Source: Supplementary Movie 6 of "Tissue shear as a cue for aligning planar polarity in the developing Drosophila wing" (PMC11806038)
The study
The authors film the epithelium of living Drosophila pupal wings, alter mechanical stress genetically, by severing the wing hinge or by laser cuts, and examine cell movement and the planar polarity protein Frizzled (Fz).

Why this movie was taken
It compares two regions of dpy-RNAi wings (Dumpy, which attaches the wing to its cuticle, is reduced). Left: unablated control. Right: 'AP-shear', filmed immediately after two rectangular laser cuts (each 50 x 5 µm, 70 µm apart) parallel to the proximal-distal axis. Grey signal is Fz::sfGFP, at cell junctions. Dots mark tracked cells, coloured by column (the figure legend says columns, the movie description rows); lines are their trajectories. By the paper's convention proximal is left and anterior is down. The clock shows hours:minutes after pupal formation, 28:00 to 29:35, about 5 min per frame (inferred). The right panel is blank in the last frame. No scale bar is shown.

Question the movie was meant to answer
How do cells in different columns move over time in the uncut region and in the region between the cuts?

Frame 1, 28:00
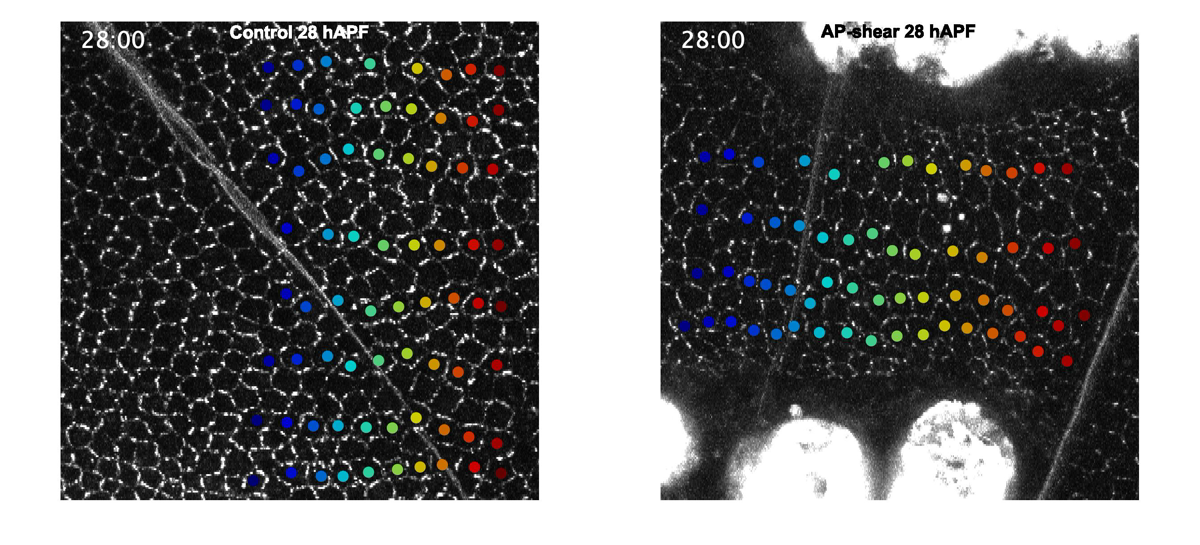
The pupal wing blade is an epithelial sheet whose cells are joined by adhesive junctions, so force in one region is passed on to its neighbours. In normal wings, hinge contraction pulls proximally while Dumpy in the apical matrix holds the wing margin to the cuticle. The resulting tension drives cell flow, elongation and neighbour exchange, and helps align planar polarity. With Dumpy reduced, that anchorage is weakened. Fz normally gathers at distal cell edges, opposite Vang and Prickle on the proximal side of the next cell. The cuts along the proximal-distal axis should uncouple the strip between them from its anterior and posterior flanks, testing how far those attachments shape cell movement.

At 28:00 the control is a continuous, closely packed polygonal sheet, with Fz::sfGFP in discontinuous patches along junctions, as expected once Fz has clustered. The cut region keeps a connected band of cells, but its junctional signal is fainter, especially beside the wounds, where outlines are nearly lost. Saturated masses along both cuts are probably damaged, autofluorescent tissue. The thin oblique lines cross cell outlines without deflecting them, so they probably lie outside the junctional plane, perhaps as cuticle folds. Without trajectories yet, this frame gives starting positions, and any instant recoil has already happened.

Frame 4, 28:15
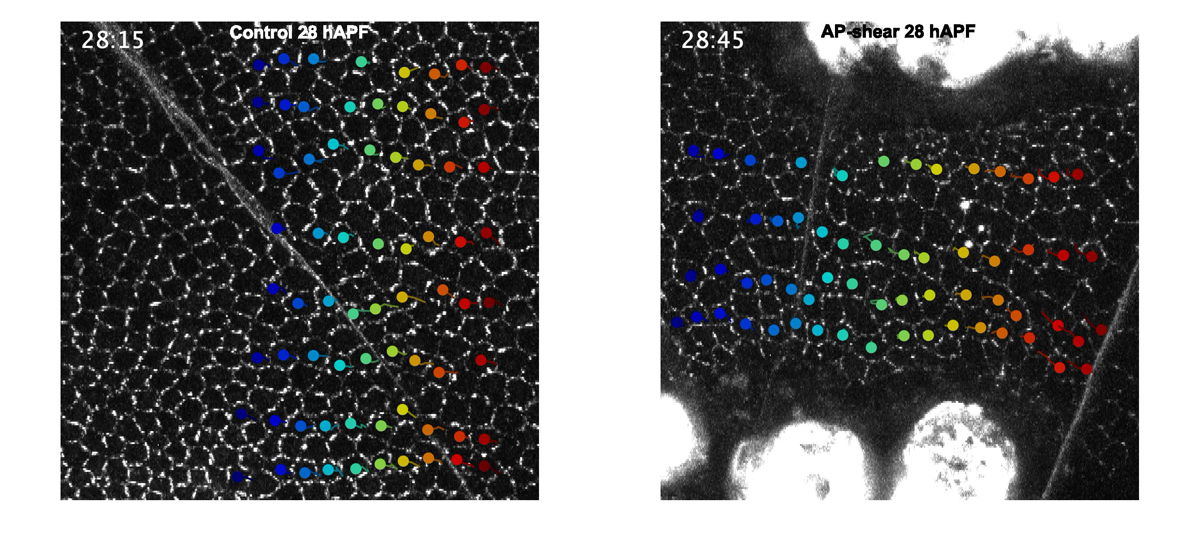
The uncut sheet drifts together toward the proximal side, while the strip between the cuts spreads along the proximal-distal axis. The panels' clocks advance differently: the control has covered 15 minutes, the cut region 45 (about 15 minutes per frame, not 5), so distances at matched frames are not matched speeds. In the control, every column shifts proximally by about half a cell and keeps its spacing. This is coherent flow, probably from residual proximal pull with weakened distal anchorage. The oblique line does not join it, but shifts about a fifth of a cell toward its distal-posterior side, so a proximal stage drift is not the cause.

Between the cuts, the most proximal cells mostly move slightly proximally, the middle ones move little, and distal cells move distally, some also anteriorly. The displacement builds over successive frames, so it is slower than elastic recoil. The tracked rows do not clearly close up along the anterior-posterior axis. Pull from tissue beyond the strip's open ends, or viscous relaxation after losing its flanks, could explain this; cell stretching and rearrangement are not yet separable.

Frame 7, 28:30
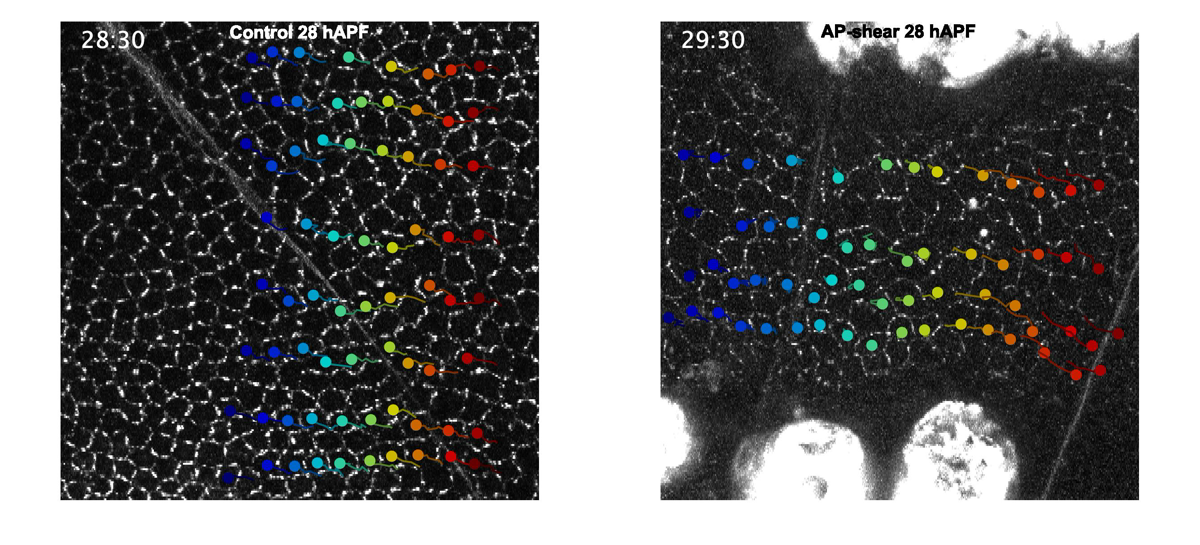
The uncut sheet keeps flowing as one body while the strip between the cuts continues to lengthen along the proximal-distal axis. In the control, every column moves another third to half a cell proximally, with a smaller posterior shift and little change in spacing, so neighbours are carried along without much local strain.

Between the cuts, the lengthening passes from one end to the other. Distal cells advance by about half a cell in the first half hour, many also drifting anteriorly, then almost stop moving distally. Proximal cells waver until then and step about a third of a cell proximally in the last 15 minutes, while middle cells stay almost in place. The tracked rows lengthen by roughly 4 to 8% over the panel's 45 minutes. The middle of the outer rows closes up only slightly, near tracking error, so narrowing remains uncertain. Continued spreading fits viscous yielding to pull from both open ends, with the lost flanks no longer resisting, but wound responses could contribute.

Junctional Fz::sfGFP looks fainter against a noisier background, possibly from bleaching or focus change, so Fz loss or repolarization cannot be inferred.

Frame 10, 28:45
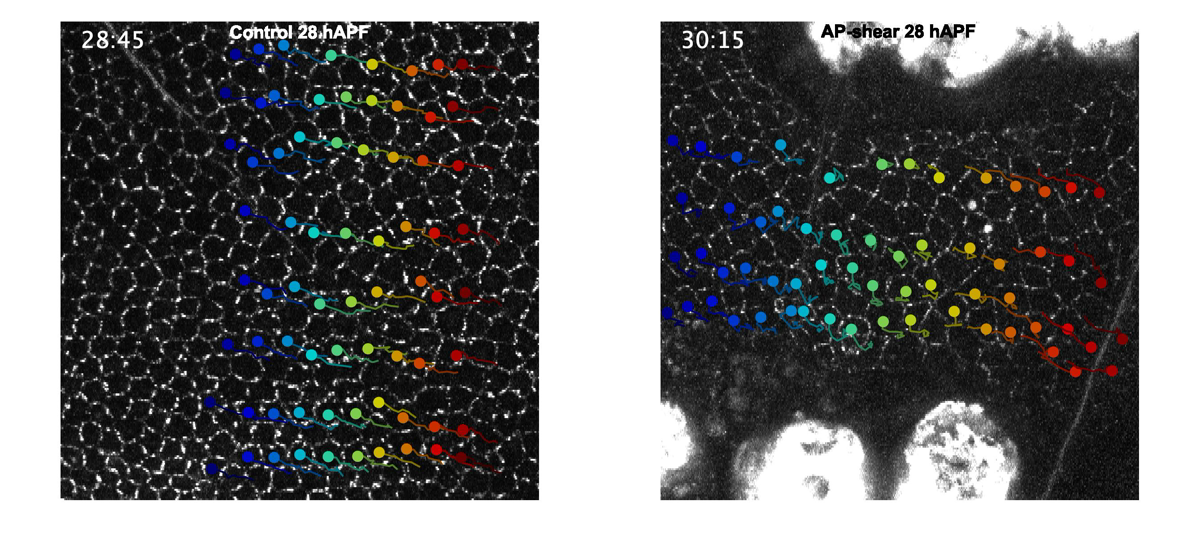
Proximal movement now dominates the strip between the cuts, while its distal end barely moves. Most proximal cells shift proximally and posteriorly, and many middle cells, nearly stationary before, join them, especially in the more anterior rows. Tracked rows still lengthen, but only by about 3% over these 45 minutes, so stretching is slowing, as expected if an initial imbalance of tension is relaxing.

A posterior step by proximal and middle cells occurs mostly in the last 15 minutes and brings the outer rows roughly 5–10% closer mid-strip. The wound masses stay put, which argues against stage drift. Convergent narrowing, wound contraction or tilting tissue could explain it; one step cannot decide. Diffuse bodies change from frame to frame beside the anterior cut, possibly blood cells or debris, so a wound response is plausible.

The control sheet flows proximally by about three-fifths of a cell in 15 minutes, its fastest interval so far. Its proximal cells outpace distal ones slightly, lengthening rows by about 2%, so strain remains small.

Fz::sfGFP outlines reappear posterior to the tracked proximal cells, suggesting that focus contributed to the earlier dimming.

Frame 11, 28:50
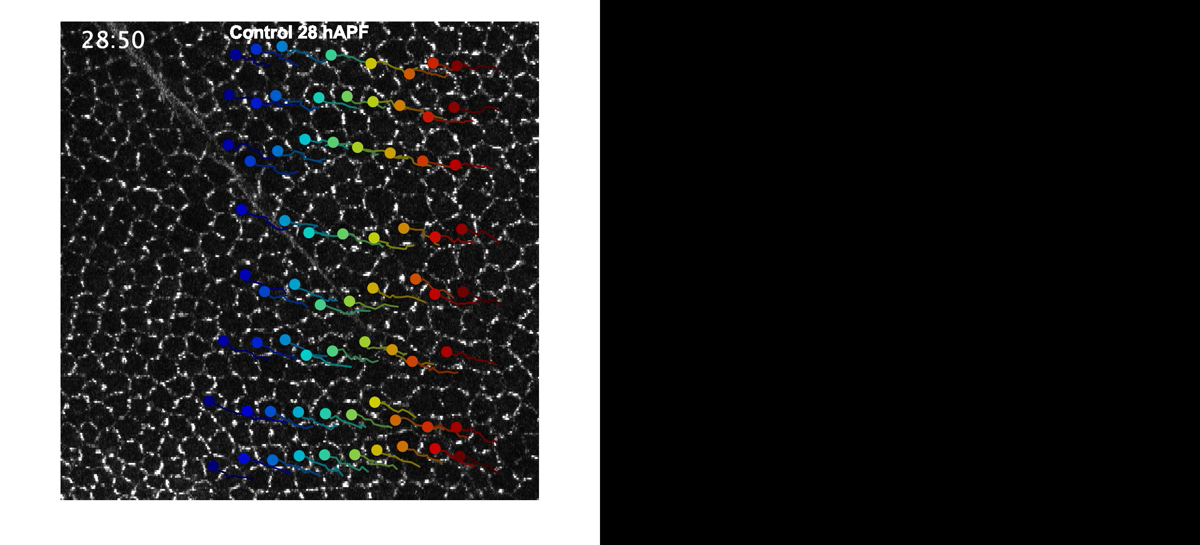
The uncut sheet keeps creeping proximally with its neighbours still together, but more slowly. Most tracked cells move about a tenth of a cell in five minutes, roughly half the earlier pace, and some barely move; one short step cannot show whether the driving pull is fading. Distal cells now tend to advance more than the most proximal ones, shortening the rows by perhaps 1–2%. This is opposite to the slight lead of proximal cells noted before, so that difference was probably fluctuation or tracking scatter rather than steady stretching.

The oblique line, which had faded almost away, can again be followed farther across the sheet, yet cell outlines pass through it undisturbed. A changed focal depth over an overlying cuticle fold is the likeliest reason. Fz::sfGFP on the line's proximal side was already fainter at the start and does not change with it, so no loss of Fz is indicated.

The cut-region recording has ended (last clock 30:15), so whether the strip's slowing and posterior shift persisted cannot be judged.

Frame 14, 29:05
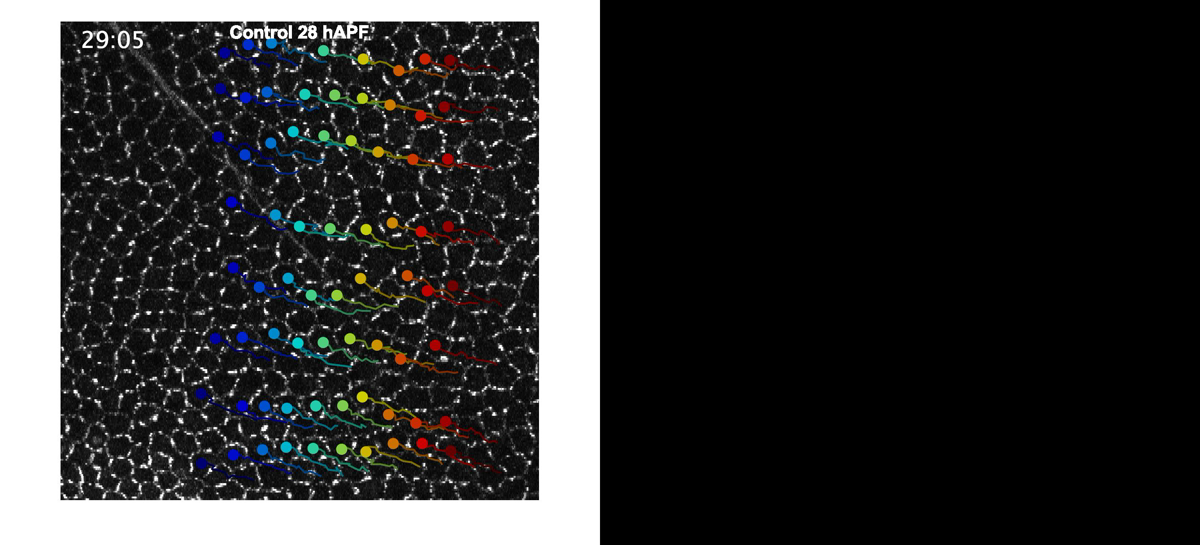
The uncut sheet is still carried proximally as one body, now with a clear posterior component, so the flow has not run down an hour into the recording. Over these 15 minutes, cells move about a third to two-fifths of a cell proximally and roughly half that distance posteriorly, similar to earlier intervals. The first five minutes bring less proximal movement, then it picks up. The oblique line stays put while tracked cells beside it move away proximally, so the tissue itself is moving.

Proximal and distal columns advance almost equally and the rows keep their spacing, so the slight shortening noted at 28:50 did not continue. Such uniform movement suggests a sustained pull from outside this region, probably the contracting hinge acting on a weakly anchored blade, but does not reveal how much tension the cells bear. The posterior component may reflect curved, blade-wide flow.

Fz::sfGFP remains in junctional patches, with no evident repolarization.

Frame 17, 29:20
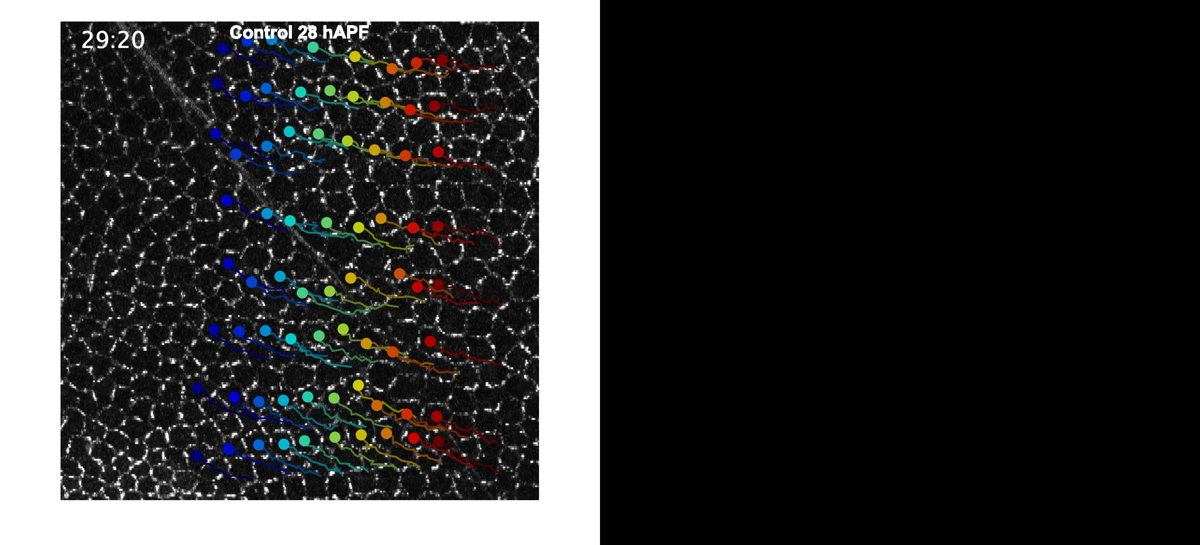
The uncut sheet is still drawn proximally, but the flow is slowing and no longer uniform. Tracked cells move between a quarter and a third of a cell in 15 minutes, and most nearly stall in the last five. The most proximal column gains only about a seventh of a cell, while the most distal gains about a third, shortening the rows by roughly 2–2.5%. The posterior drift is larger in the anterior rows than in the posterior ones, so the rows also close up by about 1.5%.

Distal tissue is thus catching up with slower proximal tissue, as expected if the proximal pull is weakening or cells ahead resist. Slight closing along both axes hints at apical area reduction rather than convergent extension. The change exceeds the scatter between cells, but it is no larger than the opposite swing in row length before 28:45, and tissue curvature or tilt could mimic it, so it may yet prove a fluctuation.

Fz::sfGFP remains in junctional patches, with no resolvable repolarization.

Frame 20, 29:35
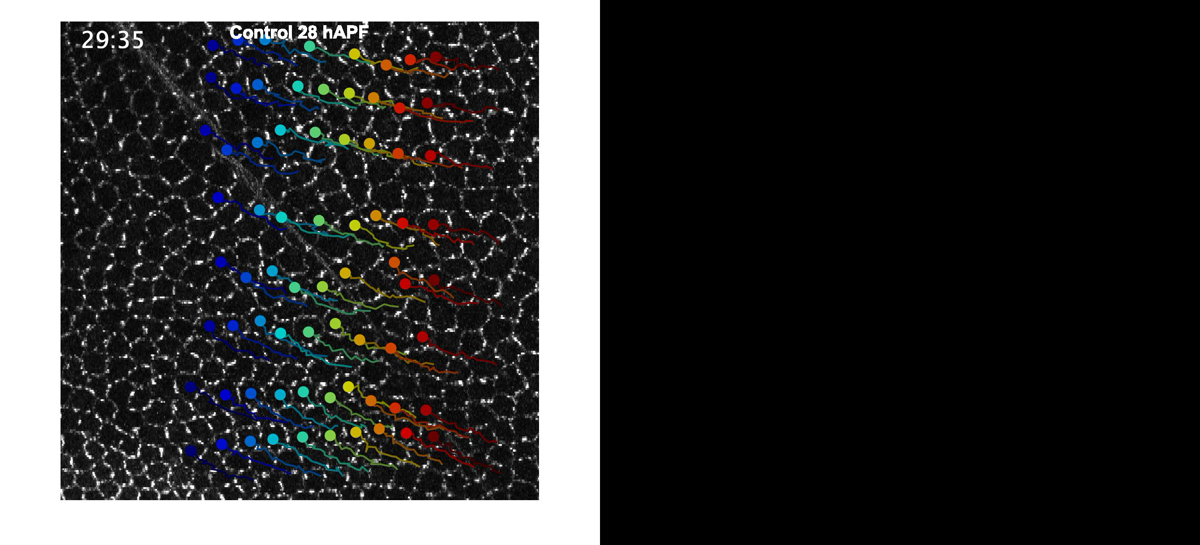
The uncut sheet is still drawn proximally as one body. The near-stall at 29:20 was therefore brief, although the flow remains slower than in the first half hour. Tracked cells move about three-tenths of a cell proximally in 15 minutes, with a smaller posterior drift, and individual cells advance in uneven steps. The most proximal column again keeps pace with the most distal one, so row shortening has stopped, but it has not reversed. The sheet ends about 2% shorter along the rows and 4–5% closer across them, so a small apical area reduction remains possible, as do curvature and tilt.

Over the 95 minutes, the trails record about two and a half cell widths of proximal travel and roughly one of posterior travel, on nearly parallel paths in every column. This is mostly transport with little local strain, probably under hinge pull with weakened Dumpy anchorage; tension itself is not measured. Between the cuts, the columns instead separated along the proximal-distal axis, which suggests that anterior and posterior attachments normally help keep this motion coherent. Wound responses remain an alternative.

Fz::sfGFP stays in junctional patches, with no resolvable repolarization.

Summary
The pupal wing blade is a sheet of adherent cells that passes force between neighbours. Normally, hinge contraction pulls it proximally against a margin anchored to the cuticle through Dumpy-dependent matrix (PMC4574473). With Dumpy reduced, the uncut sheet flows proximally as one body from 28:00 to 29:35. Its cells travel about two and a half cell widths proximally and about one posteriorly, while rows shorten by only about 2%. The flow is slower in the last half hour. Hinge pull on a weakly anchored blade is the likely drive: in the same study's severed-hinge wings of this age, cells move distally instead. Tension is not measured.

The strip between the cuts behaves differently. By its own clock at 29:30, distal cells have moved about one cell distally and partly anteriorly, middle cells little, and proximal cells about half a cell proximally, so rows are 10–15% longer. Distal movement carries most of this until 29:15; then it nearly stops and proximal movement takes over. By 30:15 stretching has slowed. Gradual spreading suggests viscous yielding after losing flanking tissue; wound responses could contribute. Fz::sfGFP shows no resolvable repolarization.

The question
In the uncut region, all columns move proximally at similar average speed, on nearly parallel paths. Between the cuts, movement depends on column: distal cells go distally, middle cells nearly stand still, and proximal cells move modestly proximally, so columns separate.

The movie answers this clearly as description, but only partly as a fair comparison and as mechanism. The panels' clocks advance differently, so the best match is the uncut frame at 29:35 against the cut panel reading 29:30, shown beside control 28:30. The cut recording ends at 30:15, beside control 28:45, although the movie's description gives 29h35m as the end; its speeds depend on that clock. There is one region of each kind, the control being the recording also used in Movies 3 and 5, with no Dumpy-normal wing here and no force measurement.

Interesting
1. The uncut rows also close up along the anterior-posterior axis, by about 5% in middle and distal columns and 3% proximally between 28:00 and 29:35, without lengthening. This could be apical area reduction, or curvature and tilt. Blade area is known to fall when Dumpy attachments are weakened (PMC4574473). Confidence is moderate for the closing and low for the cause. Segmenting cell areas in full z-stacks would test it.

2. The middle of the cut strip narrows late: its outer tracked rows come roughly 5–10% closer between 29:30 and 30:15, mostly as anterior rows step posteriorly, while its distal part keeps its width. Convergent narrowing, contraction around the anterior wound or tilt could do this; diffuse, changing bodies beside that wound may be blood cells or debris. Confidence is moderate for the step and low for the cause. Longer z-stack recordings with tracked neighbour exchange, plus a blood-cell marker, could separate these.

3. Cells in the uncut region cross an oblique line by about two cell widths. The line is not fixed: it fades, reappears and shifts by roughly three-quarters of a cell toward its distal-posterior side. If it is a cuticle fold, the epithelium moves relative to its covering, as weakened attachment would allow, but part of the posterior drift could be movement of the sample. Confidence is high for the relative motion and low for the line's identity. Cuticle labelling alongside a membrane marker, in normal and dpy-RNAi wings, would test it.

